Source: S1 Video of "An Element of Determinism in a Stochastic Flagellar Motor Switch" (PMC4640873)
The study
The authors follow swimming Vibrio alginolyticus, strain YM4 (Pof+ Laf-, a single polar flagellum and no lateral flagella), and measure how long the motor stays in each rotation state. Counter-clockwise rotation pushes the cell body (forward swimming); clockwise rotation pulls it (backward swimming).

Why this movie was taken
It is one of four short example clips showing how motor state is judged from the position and orientation of the cell body. Cells swim freely in a 10 µm deep chamber and are filmed with a 60x objective and a CCD camera at 30 frames per second (about 33 ms per frame); a camera pixel is 0.25 µm. There is one greyscale panel, with no fluorescent marker, clock or scale bar. The image appears enlarged, so the scale of the file's pixels is uncertain, as is whether every movie frame is one camera frame. The medium for this clip (TMN buffer with or without phenol) is not stated.

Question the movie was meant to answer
How do the position and orientation of the cell body change from frame to frame, and what can be inferred about the motor's rotation state?

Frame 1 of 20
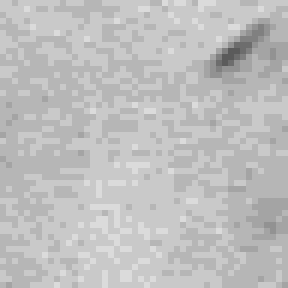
A single Vibrio alginolyticus cell swims, when its motor turns, by means of one helical flagellum at one pole. In this species, Na+ flowing through PomA/PomB stator units is known to drive the rotor, and phosphorylated CheY, the output of the chemotaxis pathway, promotes the switch from counter-clockwise to clockwise. Counter-clockwise rotation makes the filament push the body, and clockwise rotation makes it pull. In earlier work on this species, the return from clockwise to counter-clockwise often led to a flick, as the flexible hook buckled and swung the body to a new heading. The experiment uses the body as a readout of the motor: steady travel along the long axis means thrust, reversal means a switch, and loss of travel with only Brownian jitter would suggest the motor is not driving.

Here the rod lies obliquely, with its long axis well defined. If each image block is one camera pixel, it is roughly 3 µm long, reasonable for a Vibrio. One end is darker, probably because the body is tilted in depth, so this does not identify the flagellar pole. The filament is too thin to be seen, and one position gives no velocity, so the motor's present state is still undetermined.

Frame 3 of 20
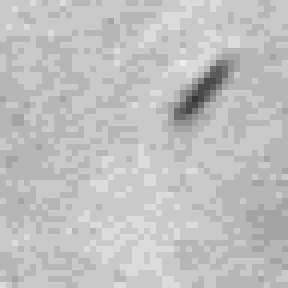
The motor is driving this cell: the body advances along its own long axis, darker end first, in two full steps with no pause or reversal. If blocks are camera pixels and movie frames are camera frames, it covers about 2.5 µm in 67 ms, roughly 37 µm/s, plausible for a Na+-driven polar flagellum. Brownian motion would move a rod this size only a few tenths of a micrometre in that time, so sustained flagellar thrust is the best explanation.

The body's heading turns by about 10° and its path bends by a similar amount, far less than a flick. Body wobble against the rotating filament, rotational diffusion or drag near a chamber wall could each cause this. The rod is now more evenly dark, consistent with it levelling into focus, as the tilt suggested earlier would allow.

One rotation direction probably persists throughout, but with the flagellar pole unseen, pushing and pulling remain indistinguishable.

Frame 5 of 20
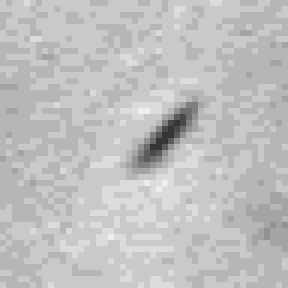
The motor is still driving the cell in the same sense: the body keeps the same end leading and advances along its long axis, with no reversal, stop or flick. It covers about 2.4 µm in this interval, close to 36 µm/s under the earlier scale and timing assumptions, so thrust is essentially unchanged. The second step looks slightly longer than the first, but the difference is about one pixel and does not show that the motor sped up.

The body's heading now varies by only a few degrees and does not keep turning the same way. That favours wobble or rotational diffusion over a steady wall-induced curve, though two steps are too few to exclude the latter.

Across about 133 ms no switch has appeared, so the rotor has probably stayed in one rotational state, with Na+ flow still powering it. Whether that state is counter-clockwise pushing or clockwise pulling remains open until a reversal or flick supplies a reference.

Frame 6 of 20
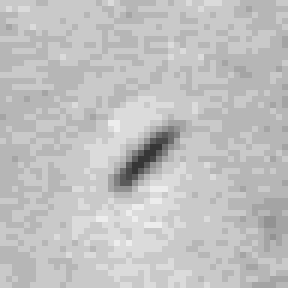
The motor is still delivering steady thrust, with no sign of a switch. In one frame the cell advances along its long axis by about 1.2 µm, or 35 µm/s under the earlier assumptions, essentially the same as its preceding average step. The body's axis and direction of travel agree within a few degrees, and the heading is almost unchanged, so there is no flick.

The full-sized step also makes a brief stop or reversal within this interval unlikely. At this size a cell has almost no inertia, so lost torque would end its travel almost at once and shorten the step. Stator torque and filament rotation have therefore probably stayed steady for about 167 ms, with CheY signalling not yet having triggered a change of rotor state.

The small heading change adds nothing for a steady wall-induced curve. Pushing and pulling still look alike here.

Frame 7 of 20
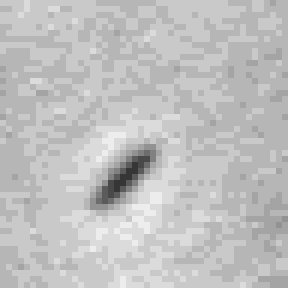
The motor keeps driving the cell in the same sense, with no visible change in its state. The same end leads, and the body advances about 1.2 µm along its long axis, close to 36 µm/s under the earlier assumptions. This matches the preceding step within about a pixel, so flagellar thrust has not measurably risen or fallen.

The direction of travel still lies along the body axis, whose tilt changes by no more than a few degrees. A flick would swing the body far more, so there is no sign that the hook has buckled. The straight path also further weakens the idea of a steady wall-induced curve.

The cell has now swum steadily for about 200 ms, so the rotor has probably held one direction, with Na+-powered stators still supplying torque. One uninterrupted run still cannot tell counter-clockwise pushing from clockwise pulling.

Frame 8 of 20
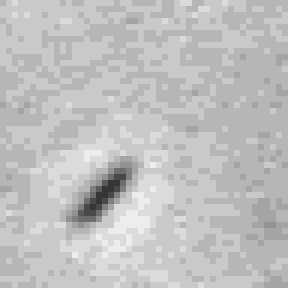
The motor is still driving the cell in the same sense, with no reversal, stop or flick. The same end leads, and the body moves about 1.1 to 1.2 µm, or 33 to 36 µm/s under the earlier assumptions. This matches the preceding step within about a pixel, so thrust has not measurably changed.

The travel direction lies roughly 10° off the body's long axis, a sideways shift of about one pixel, while the axis itself keeps almost the same tilt. Brownian displacement of a rod this size could supply part of that, as could body wobble as the cell counter-rotates against its filament, or simply measurement error. A buckled hook would instead reorient the body, so nothing here suggests a switch that ends in a flick.

The rotor has probably kept one direction for about 233 ms, still powered by Na+-driven stators. Whether the filament is pushing or pulling remains unresolved.

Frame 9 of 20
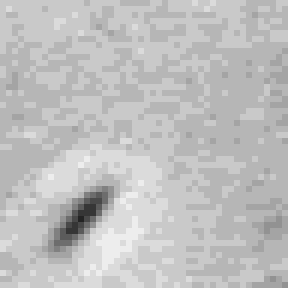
The motor is still driving the cell in the same sense, with no reversal, stop or flick. The same end leads, and the body advances about 1.4 µm, or roughly 41 µm/s under the earlier assumptions. This matches the longest earlier step, within the scatter of the run, so it does not show that stator torque rose.

Travel again lies along the long axis within a few degrees, and the body's tilt is nearly unchanged. The sideways shift in the previous step has therefore not grown into a turn, which favours body wobble, Brownian displacement or measurement error over a lasting change in how the filament directs thrust.

After about 267 ms, the rotor has probably still not switched, with Na+ flow sustaining its torque. Continued straight swimming fits either counter-clockwise pushing or clockwise pulling, so the rotation sense remains undetermined.

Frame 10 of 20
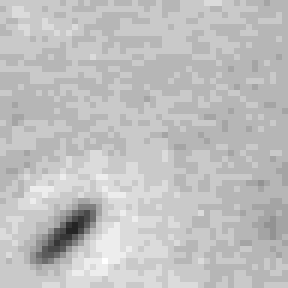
The motor is still driving the cell in the same sense, but this step is clearly the shortest so far. The same end leads and the body advances only about 0.8 µm along its long axis, or 25 µm/s averaged over the interval under the earlier assumptions. That is about 0.4 µm below the average earlier step and some three times the usual step-to-step scatter. The rod is still sharply imaged, so measurement error is an unlikely cause. The motor may have slowed, the cell may have moved partly in depth, or a switch may have begun just before or during this exposure. Only following steps can separate these.

The body axis has turned by about 5°, while the direction of travel is unchanged. Wobble or rotational diffusion could cause this, and it is far smaller than a flick, so the hook shows no sign of buckling.

After about 300 ms, the rotor has probably kept one direction for nearly all of the run, with pushing and pulling still indistinguishable.

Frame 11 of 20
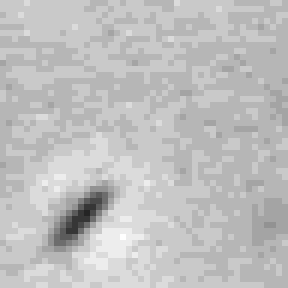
The motor has switched: the cell reverses and backs along its previous path, with the former trailing end now leading. The body retreats about 0.85 µm along its long axis, or 25 µm/s averaged over the interval under the earlier assumptions. Brownian motion would not carry it that far, so this is renewed thrust in the opposite sense. With almost no inertia, the cell follows its motor closely, so the changeover probably took no more than a few tens of milliseconds.

This step and the one before fall short of the earlier average by similar amounts, about 0.4 µm each. One abrupt switch between exposures would shorten only one of them. The switch therefore probably fell during the previous exposure, which would average the advance and retreat, or the motor slowed or paused briefly as it changed direction.

The body axis turns by only about 3°, so no flick accompanies the reversal. In earlier work, flicks followed clockwise-to-counter-clockwise switches within about 10 ms (PMC8478464). Their absence tentatively favours counter-clockwise pushing giving way to clockwise pulling, probably as phosphorylated CheY bound the rotor's FliM (PMC7505661). Flicks do not follow every such switch, however, so the next frames must test this assignment.

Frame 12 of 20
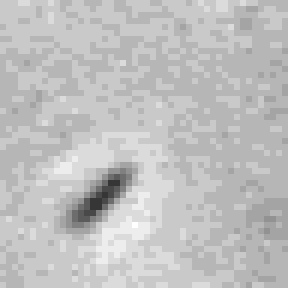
The motor has settled into its new direction and now drives the cell at close to its earlier speed. The same end leads as after the reversal, and the body retreats about 1.1 µm along its long axis, or 33 to 34 µm/s under the earlier assumptions. That matches the earlier run within about half a pixel of its average step, so the stators probably deliver similar torque in both senses, and Na+ flow still powers the motor. Any slowing around the switch was therefore over within about one frame of the reversal.

The body axis turns by only 2 to 3°, so no flick has followed. Earlier work placed flicks about 10 ms into forward swimming (PMC8478464), so one should have appeared by now. This supports counter-clockwise pushing, then clockwise pulling. It remains tentative because in a related Vibrio flicks became rarer when a weaker Na+ drive slowed the cells (PMC8478464), and this cell swims only moderately fast.

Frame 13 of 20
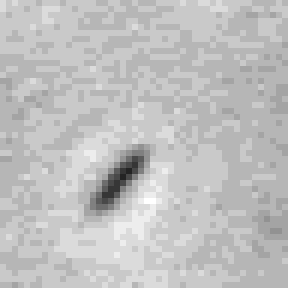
The motor holds its new direction and keeps driving the cell backward along its earlier path. The end that took the lead at the reversal still leads, and the body moves about 1.1 µm, or 33 to 34 µm/s under the earlier assumptions. This matches the previous step, so the rotor has probably stayed in its switched state, likely clockwise, with Na+ flow still powering it.

The body axis turns by about 6° and travel stays within roughly 10° of it, compatible with wobble or rotational diffusion. No delayed flick has appeared, which still favours pulling without proving it.

In earlier work on polarly flagellated bacteria, backward paths typically curved more than forward ones near a surface (PMC8478464). Little path curvature shows so far, and the cell is no faster after the switch than before it. That gives no sign of a strong wall effect, but depth is not measured, and in a 10 µm chamber the cell is never far from a wall.

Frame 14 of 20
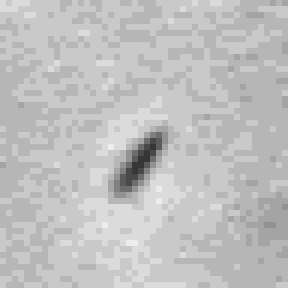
The motor holds its switched direction, and the cell keeps backing away from the point of reversal with the same end leading. The body moves about 1.1 µm, or 34 µm/s under the earlier assumptions, indistinguishable from the previous step. The rotor has therefore probably stayed clockwise, with Na+ flow still supplying torque, for roughly 130 ms since the switch.

Travel lies some 10 to 15° off the long axis, while the axis itself turns by only about 4°. This sideways shift of a quarter of a micrometre is more than Brownian motion typically gives a rod this size in 33 ms. Body wobble as the cell counter-rotates against its filament probably contributes. If the misalignment persists, it would suggest that the flagellum's thrust is not quite in line with the body.

The small turn is not a flick, so the pulling assignment remains favoured but unproven.

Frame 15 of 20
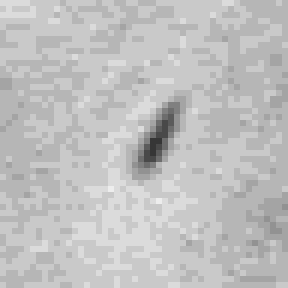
The motor is still driving the cell in its switched direction at full strength, while the cell's heading now swings noticeably. The same end leads, and the body advances about 1.2 µm, or 36 µm/s under the earlier assumptions, with no second reversal or stop.

The body axis turns by about 9°, the largest single turn so far, and in the same sense as the two turns before it. Together they rotate the body by nearly 20° in 100 ms. The path follows, bending by about 14°, so that travel lies within about 10° of the axis. Rotational diffusion of so long a rod would usually give less than this, so wobble of the body against its filament, or drag near a chamber wall during backward swimming, may contribute. A swimming cell's body typically counter-rotates at tens of turns per second, so each frame could catch it at a different phase. The turn is gradual and well short of the roughly 90° typical of a flick, so it does not suggest that the hook has buckled.

The rotor has probably stayed clockwise, pulling the cell, for about 165 ms. Continued swimming supports an unchanged state, but does not independently confirm its sense.

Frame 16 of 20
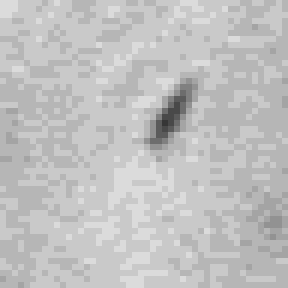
The motor keeps driving the cell in its switched direction, and the same end leads with no second reversal, stop or flick. The body advances about 1.1 µm, or 33 to 35 µm/s under the earlier assumptions. That is within a pixel of the previous step, so stator torque has not measurably changed.

Travel now lies within roughly 5° of the long axis, which itself turns by about 5° toward the path. The closer alignment weakens the idea of a fixed thrust offset and favours a fluctuating cause, such as body wobble, rotational diffusion or measurement error. The rod looks slightly shorter and its leading end fainter, so it may be tilting in depth, though the difference is small.

The rotor has probably stayed clockwise, pulling the cell, for about 200 ms. A return to counter-clockwise rotation, particularly one with a flick, would test this assignment more strongly than further steady swimming can.

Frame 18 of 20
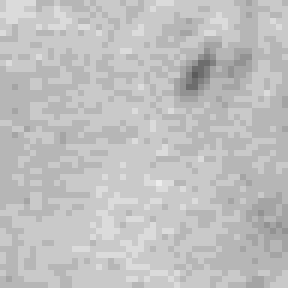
The motor is still driving the cell in its switched direction: the same end leads, with no second reversal, stop or flick. The body advances about 2.1 µm over two steps, averaging roughly 32 µm/s under the earlier assumptions. The rod is now fainter and looks shorter, blurring its ends, so small differences between the steps say nothing about torque. The fading strengthens the earlier suggestion of tilt: the cell is probably swimming out of the focal plane, so part of its travel would be hidden in depth.

The body axis keeps almost the same tilt through both steps, so the turning seen just before has not continued, though the path wavers around the axis by several degrees. Wobble of the body against its filament fits this better than a steady curve. The rotor has probably stayed clockwise, pulling the cell, for about 265 ms, though the sense remains inferred.

A faint shape emerges about 1.5 µm to the side of the rod. A similar faint shadow lay beside the cell in the first frame, when it was also less well focused, so this is probably part of the cell's own defocused image. Its sideways position argues against the polar filament, and a second cell is less likely.

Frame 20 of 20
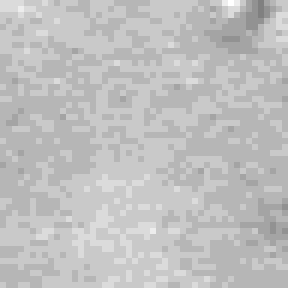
The motor is probably still driving the cell in its switched direction, but this can no longer be read reliably. The fading body moves about 1 µm per step, near 30 µm/s under the earlier assumptions, so thrust evidently persists. By the end it is a diffuse dark arc beside a bright patch, as expected of a rod that has swum or tilted well out of focus, and it is partly cut off as the cell leaves the field. Its axis is lost, so a small turn, or even a late flick, could be missed.

The faint neighbouring shape travels in step with the rod and merges into the same arc, which further supports its being part of this cell's defocused image.

The clip thus shows one clear reversal, between runs of at least about 300 and probably 330 ms. Both are cut off by the recording, so neither is a full dwell time. Without a switch back, counter-clockwise pushing followed by clockwise pulling remains favoured but unproven.

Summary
A single polar flagellum propels this Vibrio cell. From other work, Na+ flow through PomA/PomB powers the rotor, and phosphorylated CheY promotes the switch to clockwise. Viscous drag dominates at this scale, so travel of the body follows motor torque almost instantly.

From 0 to about 300 ms (frames 1–10, assuming 33 ms per frame and 0.25 µm blocks), the motor drove the cell along its long axis at roughly 36 µm/s, with the last step clearly short. By frame 11 (about 333 ms) the rotor had switched, and the former trailing end led without the cell turning around. The cell then swam back close to its earlier path at about 34 µm/s, its body swinging by nearly 20° between frames 12 and 15 before steadying. From about frame 15 or 16 it tilted or swam out of focus, and by frame 20 (about 633 ms) its axis was unreadable.

No frame-long stop, flick or second switch was visible. Counter-clockwise pushing followed by clockwise pulling is the well-favoured order, though the frames alone do not prove it.

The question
The movie answers this partly. It clearly shows that body position and orientation reveal a change of motor state: the cell advances about 1.2 µm per frame with the axis changing by only a few degrees per step (frames 1–9), takes a step of about 0.8 µm (frame 10), then retreats along that axis (frames 11–18). Directed travel in both runs implies a rotating motor, and reversal without body rotation implies a switch, near the frame 10 exposure.

The absolute direction is not shown, because the filament and flagellar pole are invisible. The missing flick alone is modest evidence, since in Vibrio cholerae flicks become rarer when a weaker Na+ drive slows the cells (PMC8478464). The study's companion clips strengthen it. In both clips captioned clockwise to counter-clockwise the body swings by more than 50° around the reversal; in the one captioned slow counter-clockwise to clockwise it keeps its axis, as here. The captions also leave fast counter-clockwise to clockwise as the case this fourth clip probably illustrates. A pause shorter than a frame cannot be excluded, and neither run gives a full dwell time.

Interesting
1. The cell swims at similar speeds before and after switching, about 36 and 34 µm/s, a difference no larger than the step-to-step scatter. The motor may deliver similar torque in both directions. Confidence is moderate; hidden depth motion could mask a difference. Three-dimensional tracking of many cells, with filament rotation measured, would test it.

2. The steps on either side of the reversal are both short, about 0.8 to 0.85 µm against a usual 1.1 to 1.2 µm. The shortfall is well outside the scatter of other steps, so it is probably real. An abrupt switch in the middle of a long exposure would produce it, and so would a motor that slows or stops for about 20 ms while switching. Confidence is moderate that the deficit is real but low as to its cause, because exposure time is unknown. The companion slow event differs: its cell creeps and then all but stops for a frame. Filming at 1,000 frames per second or more, ideally with a labelled filament, would separate these.

3. After reversing, the body axis turns in one sense by nearly 20° between frames 12 and 15, then swings back by about 5° and holds, while the path bends by about 20°. Body wobble and rotational diffusion could explain this, but so could the curved backward swimming known near surfaces in polarly flagellated bacteria (PMC8478464). Confidence in a wall effect is low. Comparing path curvature with measured depth, in both swimming directions, would test it.

